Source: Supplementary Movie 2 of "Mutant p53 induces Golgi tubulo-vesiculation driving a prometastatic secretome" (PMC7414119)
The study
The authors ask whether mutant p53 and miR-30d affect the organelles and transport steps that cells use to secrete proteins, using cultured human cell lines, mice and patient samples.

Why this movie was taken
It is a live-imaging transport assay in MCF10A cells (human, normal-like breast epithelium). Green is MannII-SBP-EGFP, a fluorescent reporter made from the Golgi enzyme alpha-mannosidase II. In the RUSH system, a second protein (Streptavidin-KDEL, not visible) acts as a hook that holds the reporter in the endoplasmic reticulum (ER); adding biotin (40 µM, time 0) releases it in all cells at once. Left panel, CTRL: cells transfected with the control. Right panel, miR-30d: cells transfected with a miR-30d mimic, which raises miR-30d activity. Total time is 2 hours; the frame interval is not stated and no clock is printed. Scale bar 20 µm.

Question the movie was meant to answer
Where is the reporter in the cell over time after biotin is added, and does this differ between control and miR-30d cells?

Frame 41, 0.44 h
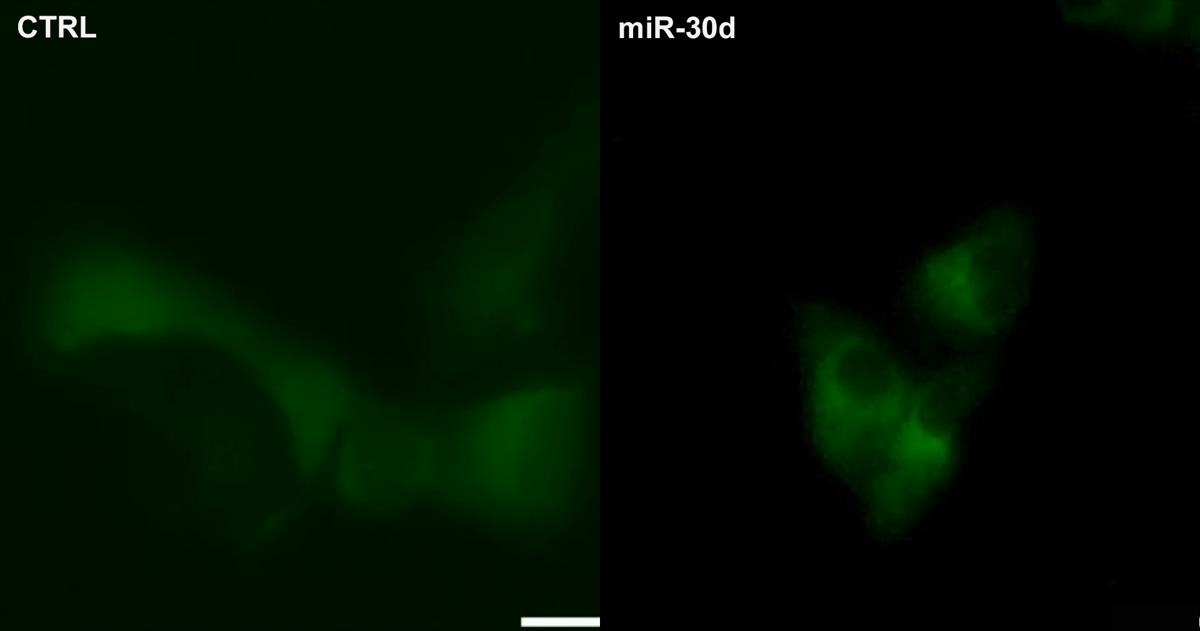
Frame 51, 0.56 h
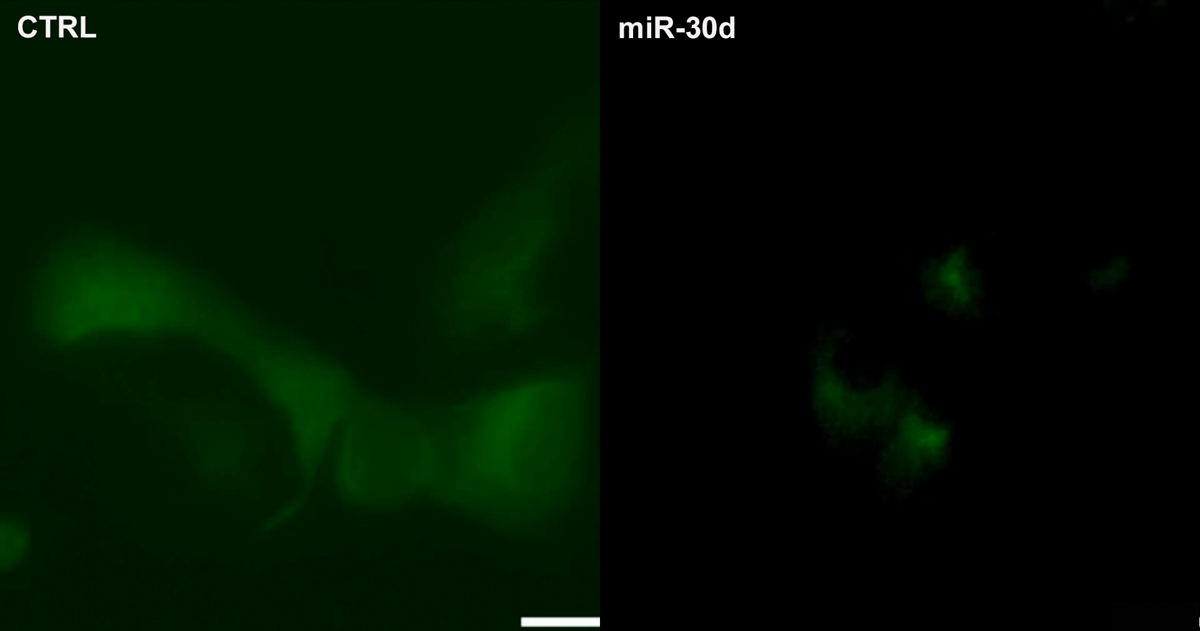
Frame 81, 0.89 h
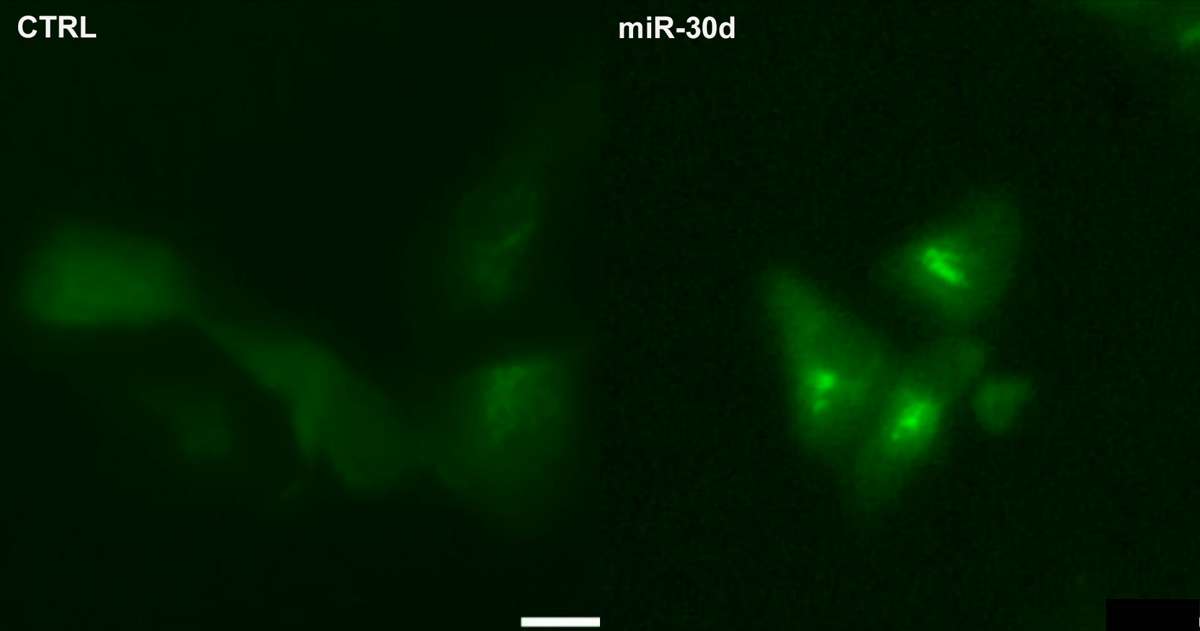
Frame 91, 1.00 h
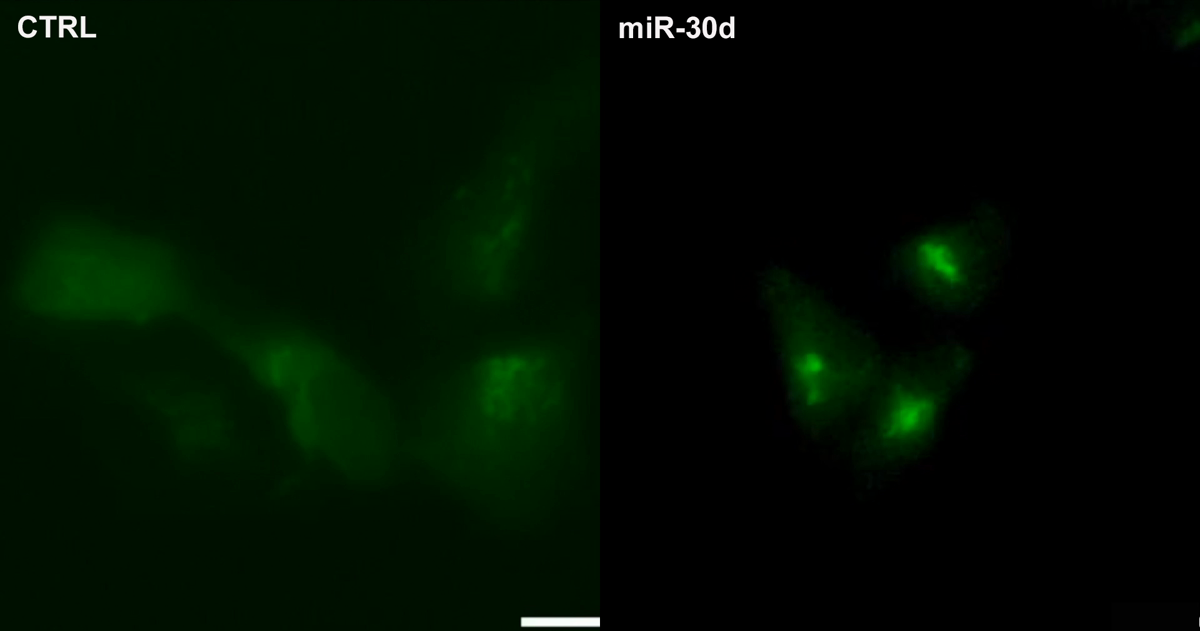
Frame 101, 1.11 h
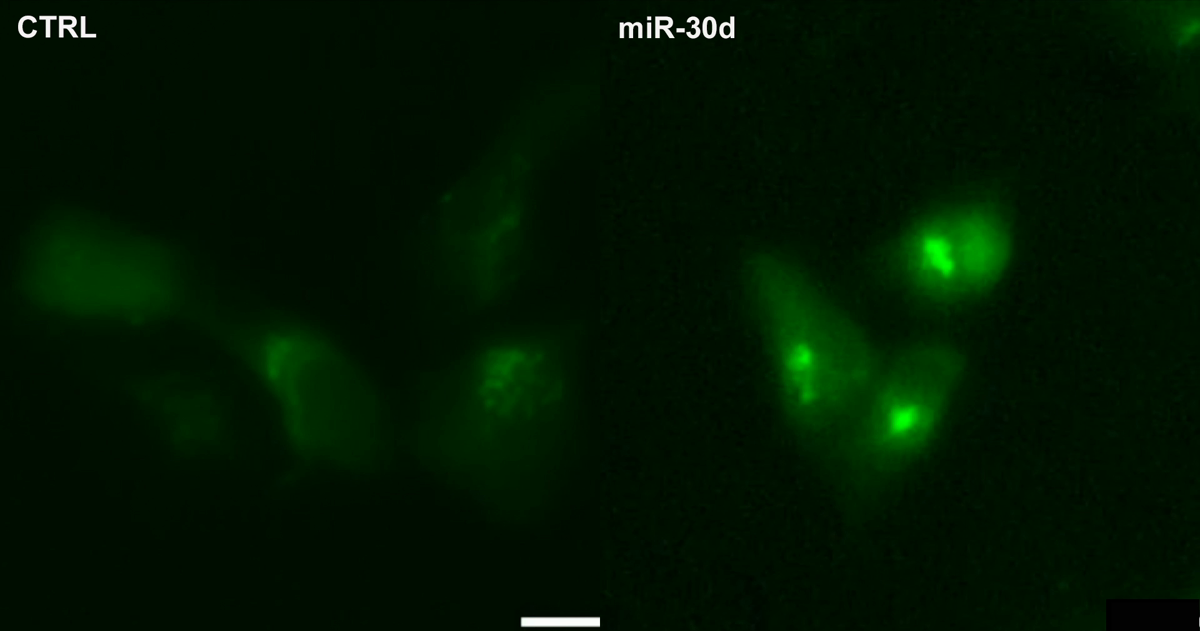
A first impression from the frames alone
The dark nuclear shadow disappears while cytoplasmic haze persists, so the late haze may not be ER. Frames: at 0.11-0.44 h the left and lower right miR-30d cells show reporter excluded from clear dark nuclei. The shadow is weaker at 0.68 h. From about 0.89 h the haze fills the cell bodies evenly, with no obvious nuclear hole even in bright views (0.89, 1.11, 1.44, 1.78 h). Knowledge: ER membrane should stay excluded from the nuclear interior. Inference: the late haze may be a different pool, such as cleaved soluble EGFP, autofluorescence, reporter on the surface, or light from above and below the nucleus. The notes favoured residual or newly made ER reporter, and this loss of exclusion weakens that. If some reporter escapes to the surface or is clipped, MannII would not be a strict end-point Golgi resident here.

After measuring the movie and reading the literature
Nuclear shadow fades as reporter fills the Golgi
The dark nucleus seen early in miR-30d cells fades strongly once the reporter gathers in the Golgi, but the published figure still shows dark ovals at 40-60 minutes, and this non-confocal, rescaled movie gives no evidence that the haze is a new pool.

First, what went against me. I had reported that the left cell keeps a half-depth nuclear shadow throughout. A model of that cell with no nucleus, only its outline and a Golgi halo, reproduces most of the late dip. The observed dip exceeds the model's whole range in 3 of 3 frames from 81 to 111, but in 1 of 4 from 121 to 171. The second reading of the same fit is near zero late, and no far rim is seen on axis in the left cell late. So the first reader's fading is real and strong: from about a third to a few per cent or none, in 1 of 3 miR-30d cells. The other two could not be scored reliably: the arc test misses visible early nuclei in the lower right cell and is erratic in the upper one. The lower right cell does show a far rim in frames 101-121 (8-14%) but hardly in 161 (2%).

Biologically, the reporter begins in ER membrane, which leaves the nucleus dark, and then gathers in the Golgi. As the ER empties, the contrast that outlined the nucleus shrinks, while light from above and below it, Golgi glow and background remain. The authors state that this imaging is not confocal. The movie is 19 repeated stills whose black level and scale change, with the Golgi often saturated. In the one control cell measured, haze already covers the round body before its Golgi appears. So haze over a cell body does not require escape from the Golgi. Dimming plus a chosen uniform floor leaves a shadow of 0.12-0.19, which is too deep for the last stills once geometry is allowed for. A change of shape or focus is probably needed too; I did not measure it.

The published figure shows the same cells. By eye, Fig 3e has dark ovals beside the Golgi in two of the three cells at 40, 50 and 60 minutes. That speaks against true loss, but the panels are small and compressed. Matching 30 and 40 min panels to frames 81 and 101 suggests five minutes per still, so the hours on the sheet are doubtful.

What is seen: fading. What is untested: its cause. No ER or nuclear marker, surface stain or blot exists here. Small ER and surface fractions of Golgi enzymes are described, and proteolytic release of other Golgi enzymes is known. The nearest opened paper uses the same reporter pair in HeLa. Nothing here supports cleaved or surface reporter, and established knowledge says EGFP cut in the Golgi lumen would not enter the nucleus. I score it as mainly an imaging effect.

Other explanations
1. Rounding, thickening or focus change between frames 61 and 81: likely contributor (about 60%, not exclusive). For: the left cell moves and changes outline then; toy model needs something more. Against: the Golgi stays fairly sharp; focus not measured.
2. Residual or newly made ER reporter in the haze: about 55%, not exclusive. For: weak dip beyond geometry in frames 81-111 and ovals in Fig 3e. Against: not shown after 111 in the movie; no ER marker.
3. Autofluorescence or medium in the floor: about 30%, not exclusive; no identified untransfected cell.
4. Plasma-membrane reporter as a main source: about 5%. For: PMC13703833 says small amounts of Golgi enzymes are found there. Against: no edge enrichment evident by eye; not measured.
5. Clipped EGFP: about 3%. Weak exclusion late is what it would predict, but EGFP cut in the Golgi lumen would not by itself reach the nucleus. No blot.
6. Shadow optically lost in the movie by frames 121-171: cannot be excluded and needs no new pool.

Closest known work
Nearest opened: PMC6797785 (passages): same Str-KDEL_ManII-SBP-EGFP pair in HeLa, scored for ManII transport; late haze over the nucleus not discussed in passages read. PMC7414119 (opened): same movie. PMC13703833 (opened, passages): a minor fraction of Golgi enzymes in the ER, small amounts at the plasma membrane; ManII-EGFP mostly Golgi; HeLa. PMC8918473 (opened, passages): SPPL3 cleaves Golgi enzymes such as MAN1A1; searches for MAN2A1 / MAN2A gave no MannII case. Rhee 2005 (90:10 Golgi:ER) seen only as a reference, not opened. Nothing is left as new beyond a caution about reading nuclear exclusion from rescaled widefield stills.

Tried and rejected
My first claim that the movie shows a half-depth shadow to the end: withdrawn after the no-nucleus model. Hessian detector: finds early nuclei, late ones masked by Golgi, also marks gaps between cells. Automatic disc scan: no usable output. Darkest-spot profiles drifted to edges. Arc test rejected for the lower right cell and not relied on for the upper cell (erratic). Far-rim rebound in the left cell is absent on axis in frames 101-161 (0.00 to -0.02), against persistence. Local-contrast patches may be filter undershoot beside the Golgi. Absolute intensity over time: scaling changes per still.

